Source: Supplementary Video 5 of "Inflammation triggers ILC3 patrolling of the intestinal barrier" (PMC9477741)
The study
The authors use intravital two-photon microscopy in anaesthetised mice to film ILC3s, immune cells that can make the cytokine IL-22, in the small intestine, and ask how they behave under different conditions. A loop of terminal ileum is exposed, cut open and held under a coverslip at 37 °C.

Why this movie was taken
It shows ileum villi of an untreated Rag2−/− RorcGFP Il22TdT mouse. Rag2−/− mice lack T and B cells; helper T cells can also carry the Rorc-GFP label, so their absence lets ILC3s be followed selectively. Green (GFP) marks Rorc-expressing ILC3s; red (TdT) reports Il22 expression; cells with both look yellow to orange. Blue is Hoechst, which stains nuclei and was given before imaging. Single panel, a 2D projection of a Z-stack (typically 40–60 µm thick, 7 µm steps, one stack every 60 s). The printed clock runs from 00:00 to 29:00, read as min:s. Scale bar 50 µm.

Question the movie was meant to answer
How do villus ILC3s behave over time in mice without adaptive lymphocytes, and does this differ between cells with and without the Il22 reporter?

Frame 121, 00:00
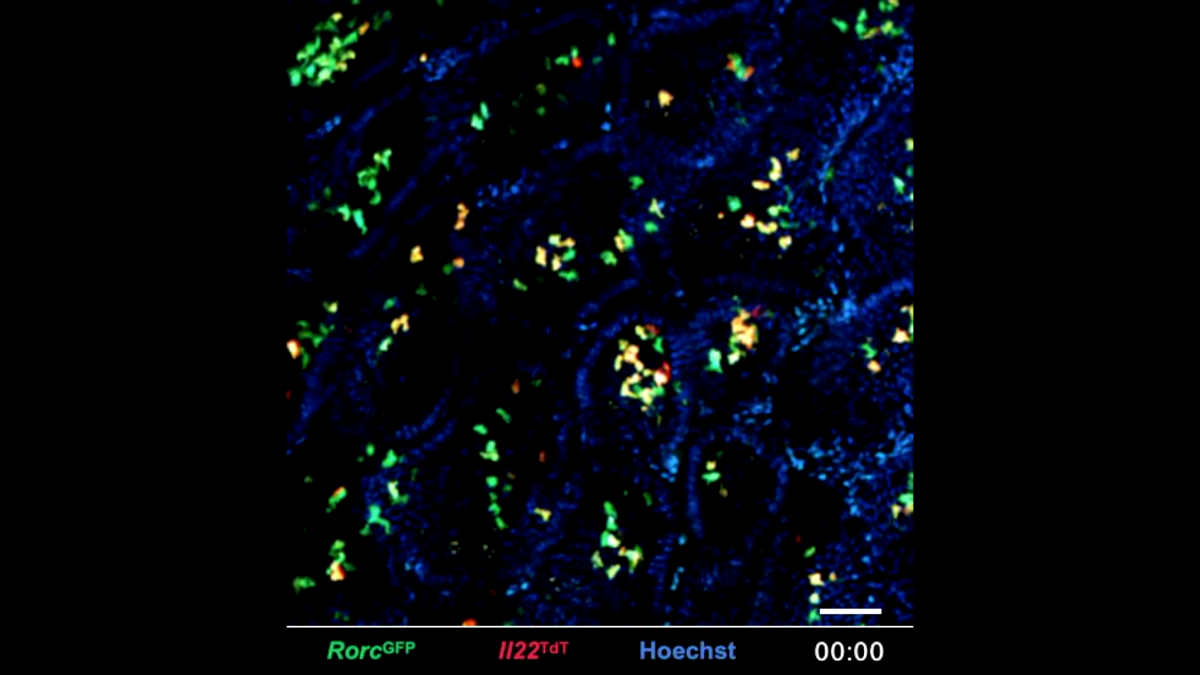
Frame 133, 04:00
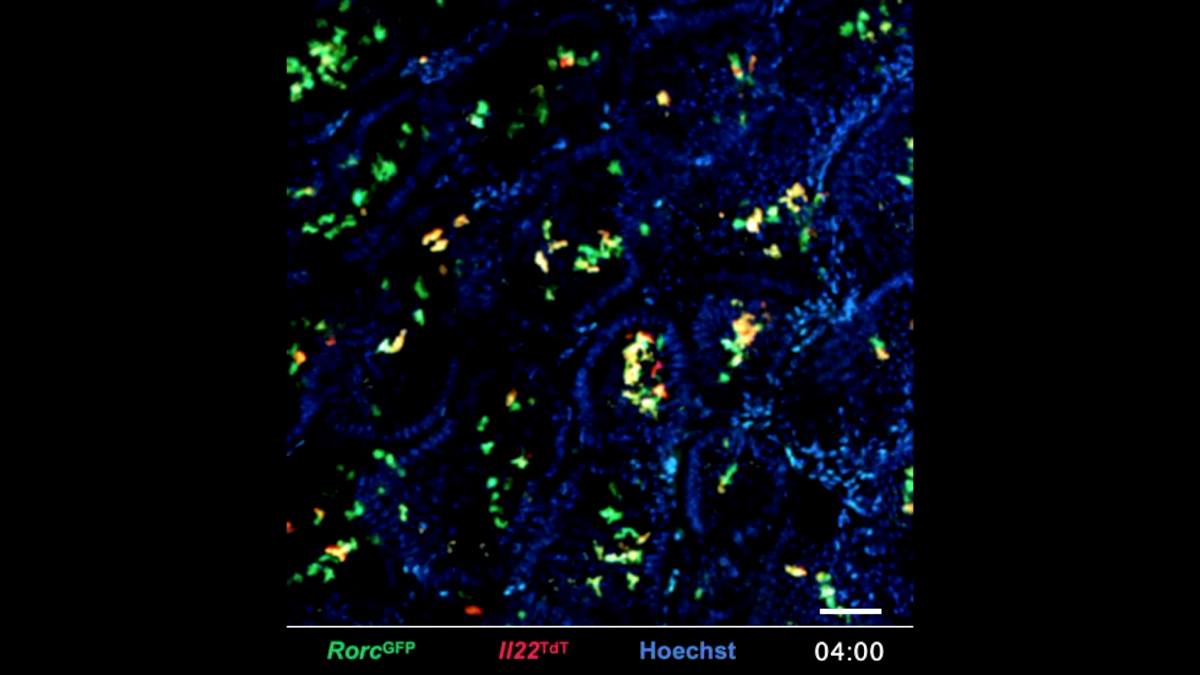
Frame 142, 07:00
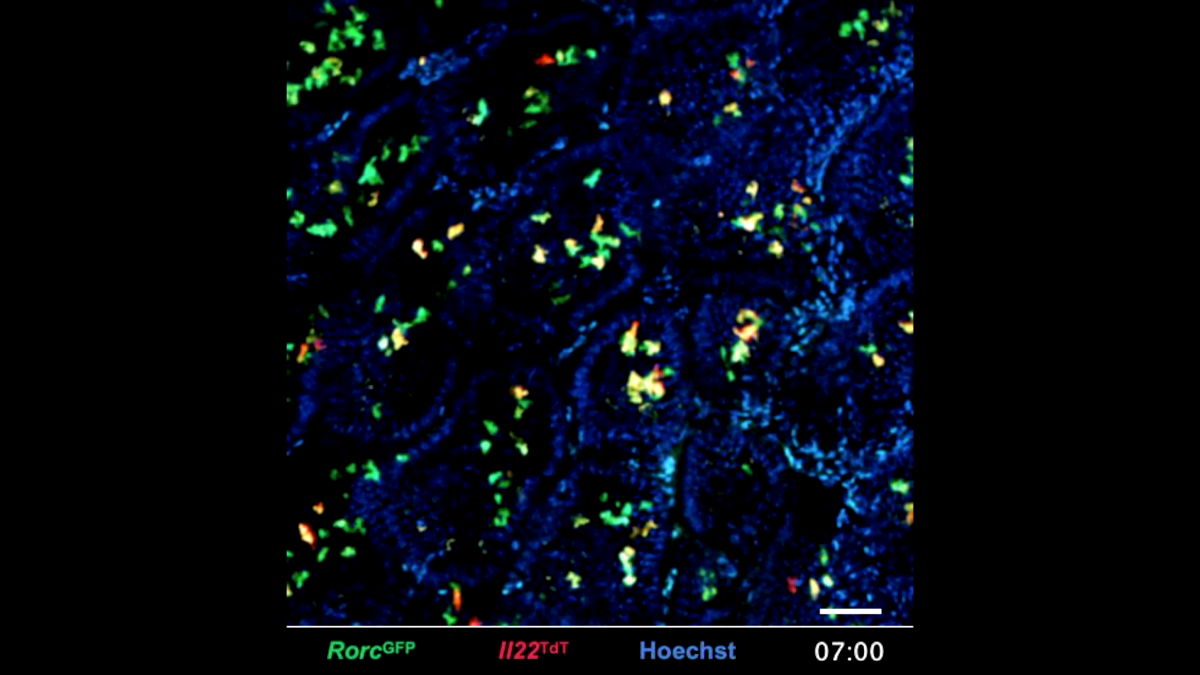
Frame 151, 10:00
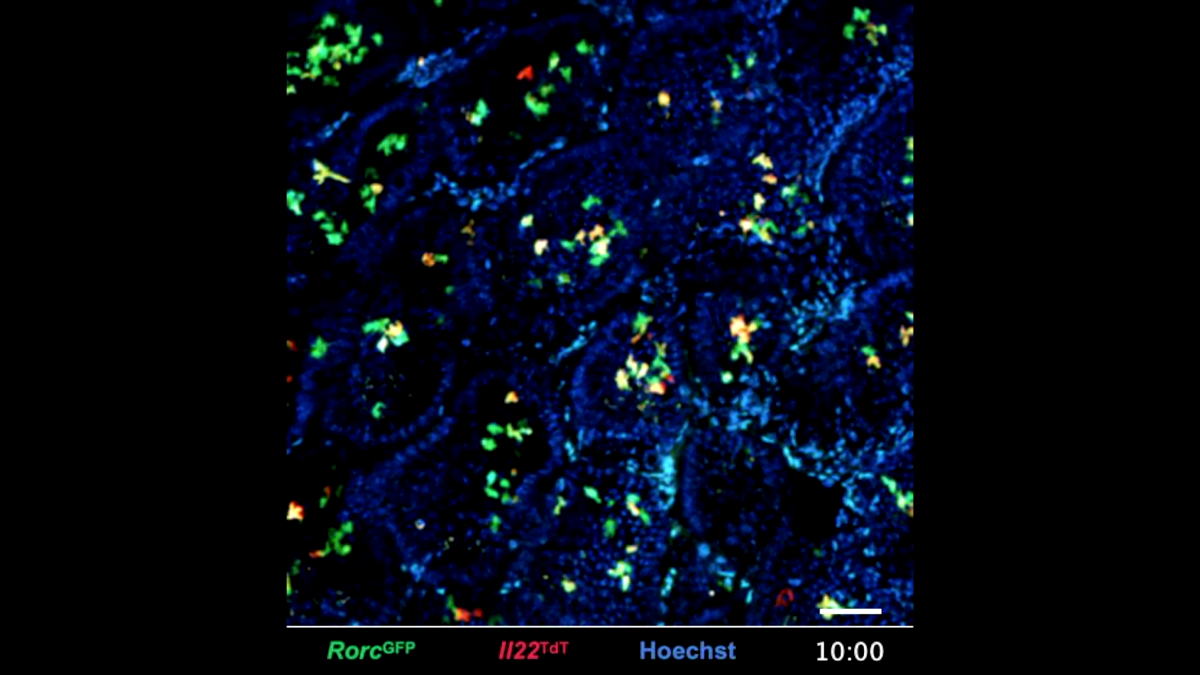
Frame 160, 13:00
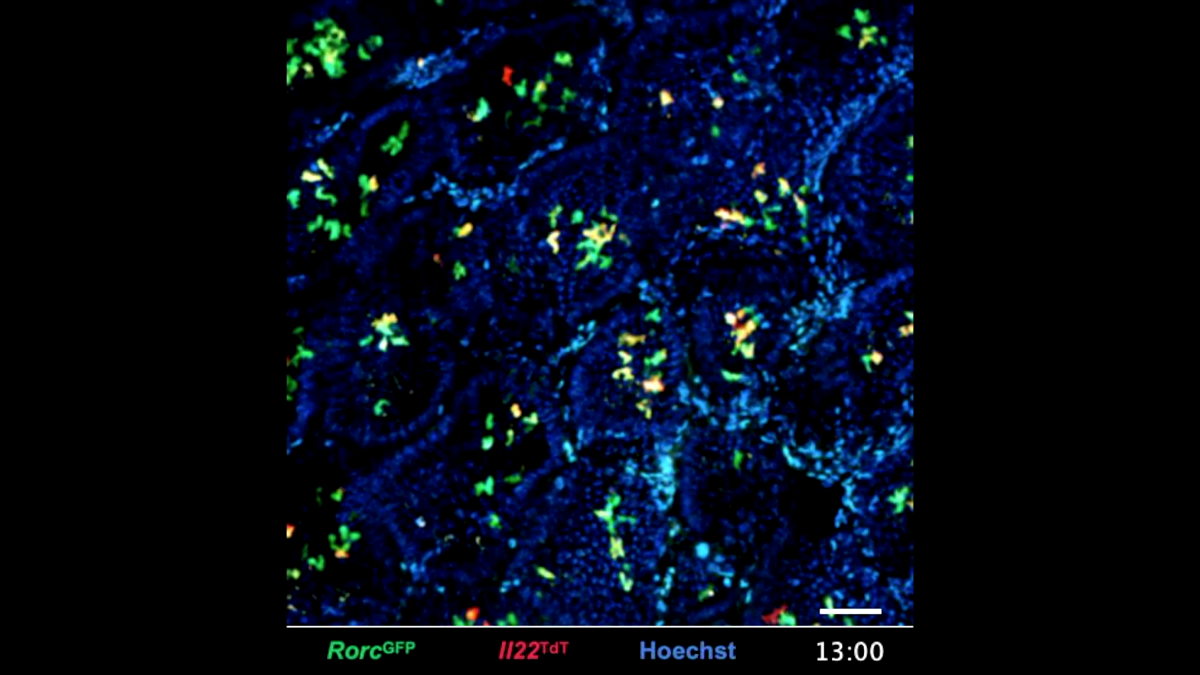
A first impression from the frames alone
ILC3s repeatedly form a ring around the same unlabelled centre of the villus core. The notes describe the central cluster opening into rings, crescents and columns, but not that the hollow keeps returning to nearly the same place. By eye, a cell-poor centre is bordered by mostly double-positive cells at 00:00-03:00, 08:00, 12:00-14:00, 22:00 and 27:00-29:00, although the cells have changed places in between. The neighbouring villus shows a comparable ring at 20:00. A void that returns while its border cells are replaced suggests a fixed structure they crawl around. From established anatomy, a villus core holds a central lacteal with capillaries and stromal or muscle strands around it. I infer that the ILC3s may be patrolling the outside of the lacteal or another hub. Chance gaps in a crowded projection remain possible.

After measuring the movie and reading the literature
ILC3 rings come and go, not fixed
Gut ILC3s in one villus do sometimes outline an empty space, but the space moves and is crossed by cells about as often as chance would give, so it does not reveal a fixed structure there.

First, what could not be tested: there is no lymphatic or vessel label in this movie and no single planes, so no measurement can say what lies in the void. What could be tested, whether one fixed place stays poor in cells, came out against the claim.

A villus core holds a lacteal wrapped in muscle, fibroblasts and capillaries, so ILC3s ringing an empty centre would make sense as cells crawling round it. Single-frame rings are real, and a 30-minute average leaves a dim spot in the central villus. But an enclosed gap can be found in 30 of 30 frames, not just the 12 listed. The gap wanders with an SD of at least 11 µm along the villus; the first gap is later up to 99% filled, and every part of the core is visited. The hole of the first ten minutes predicts nothing about the later thirds (50th and 79th percentile). Centre occupancy equals that of randomly moving cells (p = 0.46-0.50). The right villus, ring-like at 20:00, is on average fullest in its centre.

Some results point the other way. The last third's hole is also fairly low earlier (30th and 8th percentile), gaps from 08:00 cluster near one place, and one of four obstacle-free simulations gave looser gaps than observed. A small or partly deep obstacle is therefore not excluded. A full-depth one is unlikely: simulated obstacles always emptied the map, though that model is extreme.

The test can find a lasting void. In Video 9, 2 of 5 villi are poor in ILC3s at the centre through three recordings (p of at most 0.04 each, uncorrected), and in the top villus a central disc is mostly filled or crossed in only 6 of 150 frames by a 30% criterion. The other three villi there, the Video 11 villus and both Video 5 villi show no such deficit. The Video 9 centre contains nuclei by eye; it could be stroma round a lacteal, tip epithelium or depth geometry.

The paper plots tracks, speed, arrest and straightness. None of the eight figures viewed maps ILC3 position within a villus, and the passages and review file found by keyword do not mention lacteals. Six searches found no live map of ILC3s around a lacteal.

Verdict: passing rings in Video 5 are seen; a recurring ring around one fixed centre is not shown, and lacteal patrolling is not supported. The Video 9 pattern is only a lead, for Lyve1 label and single planes.

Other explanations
(1) ILC3s avoid a fixed obstacle (lacteal or other) through the whole imaged depth of this villus: ~6%. FOR: dim spot in the mean. AGAINST: hard-exclusion simulations (4-9 µm radius) always emptied the map (median minimum 0.00 vs 0.42); cells repeatedly occupy the spot; right villus is fullest in its centre. Limit: these simulations clip cells at the obstacle, an extreme case.
(2) A small or partly deep obstacle, with cells passing over or under it in projection: ~20%. FOR: stacks of 40-60 µm are flattened; softened 5-7 µm obstacles fit void clustering as well as, or in fast settings better than, none; 2 of 5 Video 9 villi are centre-poor. AGAINST: not needed for centre occupancy here.
(3) Drift, replay or display artefact: ~2%. A slow focal or Hoechst change is visible and may shift which cells show.

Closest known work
PMC9477741 (source, opened in passages): same cells, villi and movies; reports motility, not position within the villus. PMC7428020 (opened in passages): the lacteal is a single round tube surrounded by longitudinal muscle, fibroblasts, capillaries and immune cells; gives the anatomy the reader assumed, no ILC3 positions or live motion. PMC4644375 and PMC9018819: abstracts only, lacteal upkeep and cryptopatch stroma. Six searches found no live map of ILC3s around a lacteal. Left as new: nothing in Video 5; only the untested centre-poor pattern in 2 of 5 villi of Video 9.

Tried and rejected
Treating frames as independent (p = 0.05): rejected, slow cells make frames dependent. Drift correction of either sign and three thresholds: no stable hole, mean cross-third percentile 0.37-0.63. Void-clustering test: weak power, since soft obstacles overlap with none. A check output was cut off; its missing parts were rerun in shorter form in a check. Tests that could not be run: lacteal or vessel label, single Z-planes, cell tracks with identities (so 'border cells are replaced' was not measured directly). Drift up to 11 px in Video 9 was not corrected.

